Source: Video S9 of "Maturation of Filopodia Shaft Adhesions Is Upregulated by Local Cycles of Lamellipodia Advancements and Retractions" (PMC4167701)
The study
The authors film fibroblasts spreading on fibronectin-coated glass or soft gels. They ask how substrate adhesions made by filopodia (thin protrusions of the cell edge) form and change over time, and how this relates to movement of the neighbouring lamellipodium (the flat, sheet-like cell edge).

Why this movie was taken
Most of the work uses rat fibroblasts expressing β3-integrin-EGFP; this movie follows filopodia adhesions in a second cell type, an untreated human foreskin fibroblast (HFF) on fibronectin-coated glass. It is a single grey panel of confocal interference reflection (458 nm laser, focused at the cell-glass interface), with no fluorescent marker; dark areas are read as tight contact between cell and glass. Red arrows, where present, mark filopodia adhesions the authors point out. Frames are 30 s apart, from about 8 to 28 min after plating; the printed clock starts at 0 sec and reads 1170 sec at the end. Scale bar 5 µm.

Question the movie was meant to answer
What happens to the substrate contacts of filopodia over time as the cell edge moves during spreading?

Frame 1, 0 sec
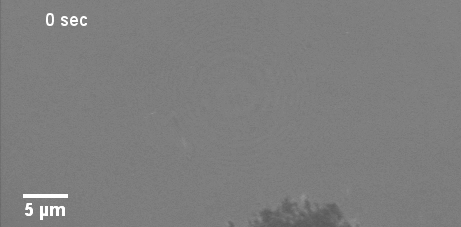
A human foreskin fibroblast, about 8 minutes after plating, is beginning to spread on fibronectin. Its integrins bind the fibronectin and connect through adaptors such as talin to actin. From other work, two actin machines share the edge: Arp2/3-branched networks push out the flat lamellipodium, while bundled, formin- or Ena/VASP-elongated filaments drive thin filopodia. Actin flows rearward in both, so a bound integrin can act as a clutch, turning polymerization into advance and letting myosin pull on the contact. The experiment asks whether contacts made by filopodia persist, mature or are lost as the neighbouring lamellipodium moves. Interference reflection reports only how close the membrane lies to the glass, so integrins and actin must be inferred here.

Only the leading rim of the cell's close contact lies in view; the rest is cut off by the field, so its total attached area is unknown. This dark rim is mottled, so the underside is probably attached unevenly, and its margin is ragged with short, micron-scale projections rather than a smooth sheet. These could be filopodia bases or small lamellipodial lobes. A tiny separate contact beside the patch may be a filopodium touching down. Most of the field is still free of close contact, though protrusions held higher above the glass could go undetected.

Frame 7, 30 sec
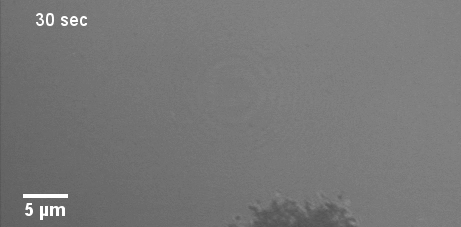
The fibroblast holds its front but widens its contact in these 30 seconds, and it keeps remodelling its edge. The centre of the margin reaches about as far as before, whereas the flanks of the patch creep outward by roughly 0.5-2 µm, so close contact in view grows by about a quarter. The short projections along the margin change shape and position. Small dark spots with bright surrounds now sit at or just beyond the rim, including on the flank where the tiny separate contact was seen. The bright parts are probably membrane held slightly higher above the glass, next to points that touch it, as expected if filopodia or small ruffles are probing the fibronectin. Whether any spot is a filopodium adhesion cannot be told yet, because no shaft is resolved.

Turnover without advance at the front suggests that actin polymerization there is roughly balanced by rearward flow and retraction, while the flanks find enough hold to spread; this is a guess from one interval. The broad darkening of the cell-free glass is a change in illumination, not new adhesion.

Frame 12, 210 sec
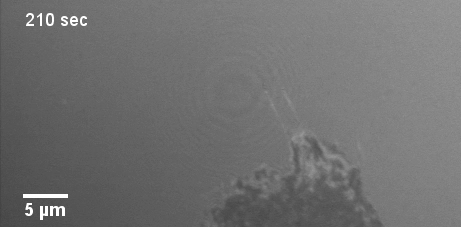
The fibroblast has gone from slow sideways spreading to clear advance of its front, and filopodia now lead it. By 60 sec a thin process leaves one flank, and by 90 sec it is about 9 µm long. Its outer shaft is bright, so probably held slightly above the glass, but a short segment near the base is dark, suggesting tight, probably integrin-based, contact. By 120 sec the adjoining edge has reached that segment, and a dark corner remains there at 210 sec while the outer shaft has faded. The contact may therefore have anchored the advancing edge, though identity across the gaps is inferred.

After 120 sec the central edge gains roughly 7 µm in 90 sec, probably by Arp2/3-driven lamellipodial protrusion. The new lobe mixes bright folds with dark streaks, so its membrane is only partly attached, unlike the more uniformly dark area behind it. Two nearly parallel filopodia now extend ahead of it, one with a small dark tip that may be a new adhesion.

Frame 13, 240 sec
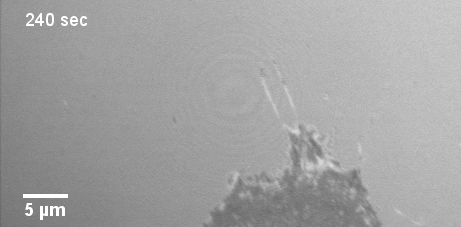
The two leading filopodia are still elongating and seem to make tight contact mainly toward their tips. Their ends advance by roughly 1.5 and 3 µm in 30 sec, consistent with actin polymerizing at the bundle tips. The one whose tip was dark at 210 sec now ends in a dark segment about 1 µm long; the other carries two short dark spots about 2.5 µm apart along its outer part. Behind these, both shafts are bright and probably arch slightly above the glass. Alternating bright and dark could also come from interference along an inclined shaft, so these contacts are provisional. The site of the earlier dark tip is now bright, so that contact was probably a transient touch, released and replaced farther out, rather than a fixed adhesion. The better contrast in this frame may exaggerate the shafts.

Behind them, the lobe gains only about 1 µm. It keeps elongated dark contacts running roughly along the filopodial direction but narrows on one shoulder, where close contact is lost. Meanwhile, the mottled membrane behind the lobe darkens more evenly, so attachment is consolidating there. Another thin process has appeared on the flank.

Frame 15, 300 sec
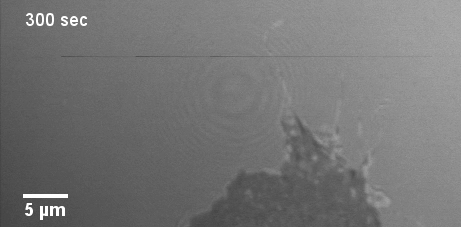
The filopodia now appear to be guiding where the lobe attaches. Two dark, tapered contacts have formed at their bases, and the longer one runs about 5 µm back along the lobe's shoulder, in line with its filopodium. Integrin contacts in or beside the actin bundle have probably lengthened there under myosin pull and rearward flow. The lobe tip gains only about 1 µm, but the raised membrane between these streaks comes down onto the glass, leaving small unattached pockets. The lamellipodium thus seems to be filling in between filopodial contacts.

Farther out, one filopodium extends about 4 µm by 270 sec, then slows and bends at its end, so it is probably loosely held. Most dark distal segments seen at 240 sec are gone by 270 sec, but one spot on the second filopodium stays at the same place on the glass until then and is lost by 300 sec. Distal contacts therefore last about 30 sec or less; the longer-lasting ones are at the bases.

A new filopodium about 5 µm long rises from the lobe's far shoulder by 270 sec, with a small dark spot, probably a new contact, at its base by 300 sec. The main edge also smooths and spreads sideways by about 2 µm, while the right flank sends out thin processes and raised folds, probably ruffles.

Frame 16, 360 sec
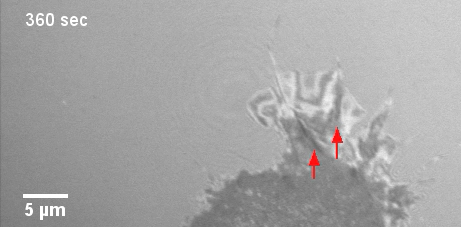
The lamellipodium now surges forward between two filopodia, and their adhesions stay behind beneath it. A sheet reaches about 5 µm past the former lobe tip in 60 sec, spanning the gap between the long filopodium and the fainter process beside it, probably by a burst of Arp2/3-driven polymerization. Its nested bands are interference fringes from membrane at varying heights above the glass, so dark there need not mean contact. The sheet has advanced faster than it has attached.

The tapered contact formed by 300 sec (lower arrow) holds nearly the same place on the glass although the edge has passed it, so it probably is an engaged integrin adhesion, unlike the brief distal touches. At the second arrow, a small dark spot at the process's base is now the start of a streak running forward along the sheet's side. This adhesion may be lengthening, though part of the streak could be a fringe.

Raised folds also unfurl beside the long filopodium and along the opposite flank, so protrusion has intensified broadly.

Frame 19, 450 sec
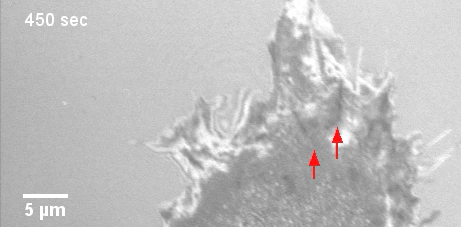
The fibroblast first loses ground where its lamellipodium was unattached, then readvances over its filopodial contacts. By 390 sec the poorly attached sheet has pulled back about 2 µm into concave arcs. One cusp sits at the end of the upper-arrow streak, as if that adhesion resists membrane tension and actomyosin pull. Protrusion then climbs along the long filopodium, leaving the field by 450 sec, at least 7 µm beyond the 360 sec sheet, probably by renewed Arp2/3-driven polymerization.

The upper streak stays in place throughout as the fringes around it change, so it is a real contact rather than a fringe, the alternative raised at 360 sec. The lower-arrow contact thins and by 450 sec barely stands out from the newly attached membrane around it; it may be disassembling or just losing contrast. Another dark, tapered contact marks a cusp on the right shoulder, suggesting the pattern repeats.

The opposite flank unfurls broad, fringed folds, still mostly above the glass, while close contact widens behind the lobe.

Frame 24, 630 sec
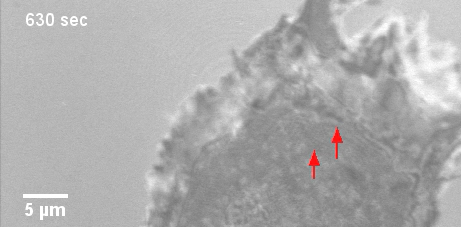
The fibroblast turns its separate lobes into a broad, continuous lamella, and the filopodial contacts now inside it take different courses. On the left flank, the folds unfurl and fill the angle beside the central lobe by 540 sec. Its edge then nearly stalls, keeping short, closely spaced dark teeth that may be microspikes or small new contacts. After 540 sec the opposite shoulder protrudes fastest: a sheet spreads at least 6 µm in 90 sec from the earlier cusp toward the neighbouring filopodia, mostly unattached, probably driven by Arp2/3.

The upper-arrow streak keeps its place but loses contrast steadily, to about half its 390 sec value by 540-570 sec and a faint trace by 630 sec; the lower contact is already indistinguishable. The right-shoulder contact behaves differently. The edge paused at it from about 390 to 540 sec and overtook it by 570 sec, yet it is still a dark streak at 630 sec. Contrast softens across the field, probably from a focus shift, so some of the fading is optical, but the upper contact is probably also disassembling or merging into the attached membrane around it.

From 570 sec, curved lines parallel to the edge border the close-contact centre, perhaps membrane relief over contractile actin arcs. A dark lens-shaped patch near the notch changes within 60 sec, so it may be a fringe.

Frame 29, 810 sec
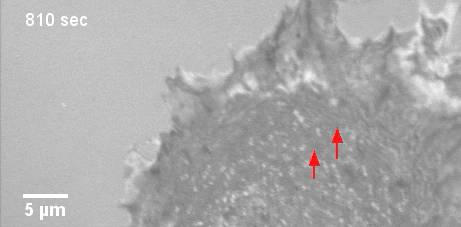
The fibroblast's protrusion slows, and attachment catches up beneath the ground already taken. Raised membrane inside the left flank settles into close contact, while that edge gains only about 3 µm in 180 sec, in local bursts. A loosely held lobe bulges from the lower flank at 660 sec, and another beside a thin filopodium higher up at 720 sec. By 750 sec the second has drawn back into a concave arc between two points, one at roughly the filopodium's former tip, which suggests that adhesions there resist membrane tension and actomyosin pull.

On the right, a spike holds the edge in place throughout. Behind it and roughly in line, the right-shoulder contact persists as a fixed streak 3-4 µm long. It is only partly weakened at 810 sec, about 4 min after the edge passed it. The arrowed adhesions did not last as long: the upper one is a faint trace at 660 sec and neither is visible from 720 sec, despite sharper contrast. Focus alone therefore does not explain their loss; disassembly or blending into the surrounding contact is likelier. The edge's longer pause at the right-shoulder contact may have let it mature, a guess from very few contacts.

Curved lines spread behind the right edge, perhaps actomyosin arcs. The numerous bright puncta underneath may be small membrane invaginations or vesicles.

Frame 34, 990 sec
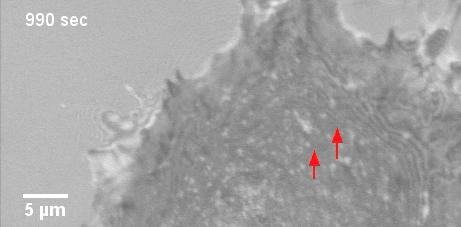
The fibroblast converts loosely held lamella into close contact while protrusion moves to its lower left flank. Between 810 and 900 sec the raised membrane behind the central lobe comes down onto the glass, and the concave edge between that lobe and the left spike fills in. From 930 sec the lower flank sends out a fringed, folded sheet about 4 µm long. It is mostly unattached, so probably a ruffling lamellipodium whose actin assembly outpaces adhesion.

The spikes at the left corner and right shoulder hold their places, probably anchored by integrins. A dark spike contact at the rim of the lower flank also stays fixed while the edge passes it from about 930 sec, and it remains dark inside the cell. The older right-shoulder contact loses its streak shape but still leaves a dark patch in the same place. Both outlast being overtaken, unlike the arrowed contacts, which have not reappeared.

Curved lines multiply behind the right edge and appear faintly on the left, consistent with actomyosin arcs building up. A narrow bright gap within the close-contact area widens by 900 sec, so contact is locally lost even as it spreads elsewhere.

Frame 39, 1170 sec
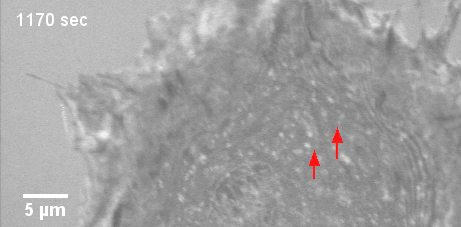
The fibroblast advances again on its left flank, with the lamellipodium spreading around filopodial contacts that stay put. By 1020 sec the folded sheet is unfurling, bordered by a dark streak that keeps its place to 1170 sec, so it is probably an integrin adhesion along a filopodium's base. By 1080 sec the sheet's corner carries a long filopodium, which then shortens by at least 3 µm after 1110 sec while the edge beside it nearly stalls.

A second sheet is already spreading beside the left corner spikes by 1080 sec and reaches about 5 µm past them by 1140 sec, probably by Arp2/3-driven polymerization. It starts mostly raised, then partly settles into close contact. The spike contacts stay fixed as the edge passes and remain dark inside the cell at 1170 sec. On the right, a short dark patch still marks the older shoulder contact, 10 min after the edge passed it. Being overtaken therefore does not itself dissolve these contacts. The arrowed adhesions have not reappeared, and whether the newer ones will also fade lies beyond the movie.

Curved lines persist behind the right edge, consistent with continuing actomyosin contraction. Overall, filopodial contacts stay behind as fixed footholds over which the lamellipodium spreads and attaches, but they differ in how long they last, and their causal role is not tested here.

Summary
The fibroblast spreads by coupling two kinds of actin protrusion to adhesion, although actin and integrins are inferred here rather than seen. At 0 sec only a mottled rim of close contact is in view; it widens slowly before the front moves. By 240 sec two filopodia lead a narrow lobe and touch the glass briefly along their outer parts, while tapered contacts form at their bases by 300 sec. At 360 sec a lamellipodium, probably Arp2/3-driven, surges between filopodia largely unattached. It draws back by 390 sec, then readvances over the contacts by 450 sec. The lobes merge into a broad lamella by about 630 sec. Protrusion then slows and raised membrane settles into close contact through 810-900 sec. Curved lines, possibly actomyosin arcs, build up behind the right edge. From 930 sec protrusion resumes on the left flank, passing spike contacts that hold their place. The general pattern is that filopodia probe, their basal contacts hold, the sheet overtakes them, and attachment follows.

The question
The movie answers partly. Filopodial contacts far from the base last about 30 sec or less (210-300 sec). Those at the bases lengthen, stay fixed on the glass and are overtaken by the lamellipodium rather than carried forward with it. Their later fate varies. The lower-arrow contact becomes indistinct between 450 and 480 sec. The upper one loses contrast steadily from 390 sec, is a trace at 630-660 sec and is not visible from 720 sec. A third contact, on the right shoulder, is overtaken by 570 sec but stays a clear streak to about 780 sec, and a dark patch remains there at 1170 sec. The left-flank contacts also stay dark after being overtaken. The edge paused at these longer-lived contacts for about 2-3 min or more, but passed the two arrowed ones within about a minute, so a pause may let a contact mature. This rests on few contacts. It agrees with Video S8 of the same study, where a β3-integrin adhesion in a rat fibroblast loses integrin after being quickly surpassed while one at a paused edge keeps more of it. Here, fading could mean disassembly or merging into the surrounding close contact, which interference reflection cannot separate. Whether these contacts help the lamellipodium advance is suggested, not tested.

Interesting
First, poorly attached sheets draw back into concave arcs ending at contacts or former filopodium tips (390 and 750 sec). Filopodial adhesions may resist membrane tension and myosin pull, limiting retraction. I am moderately confident. Laser ablation of single contacts, or traction-force imaging with and without blebbistatin, would test it.

Second, protrusion outruns attachment: fringed, raised membrane appears first (360 sec, and from 930 sec) and often settles later. Actin assembly and adhesion may therefore be separately limited. The delay is fairly clear, its cause is not. Imaging Arp2/3, paxillin and membrane height together, while varying fibronectin density, could show what sets it.

Third, bright puncta are numerous beneath the attached cell from about 420-450 sec, are harder to see while contrast is soft around 600 sec, and persist to 1170 sec. They may be membrane invaginations or endocytic sites within close contact, perhaps linked to adhesion turnover. My confidence is low, since trapped fluid pockets would look similar. TIRF imaging of clathrin and caveolin alongside interference reflection would distinguish these.

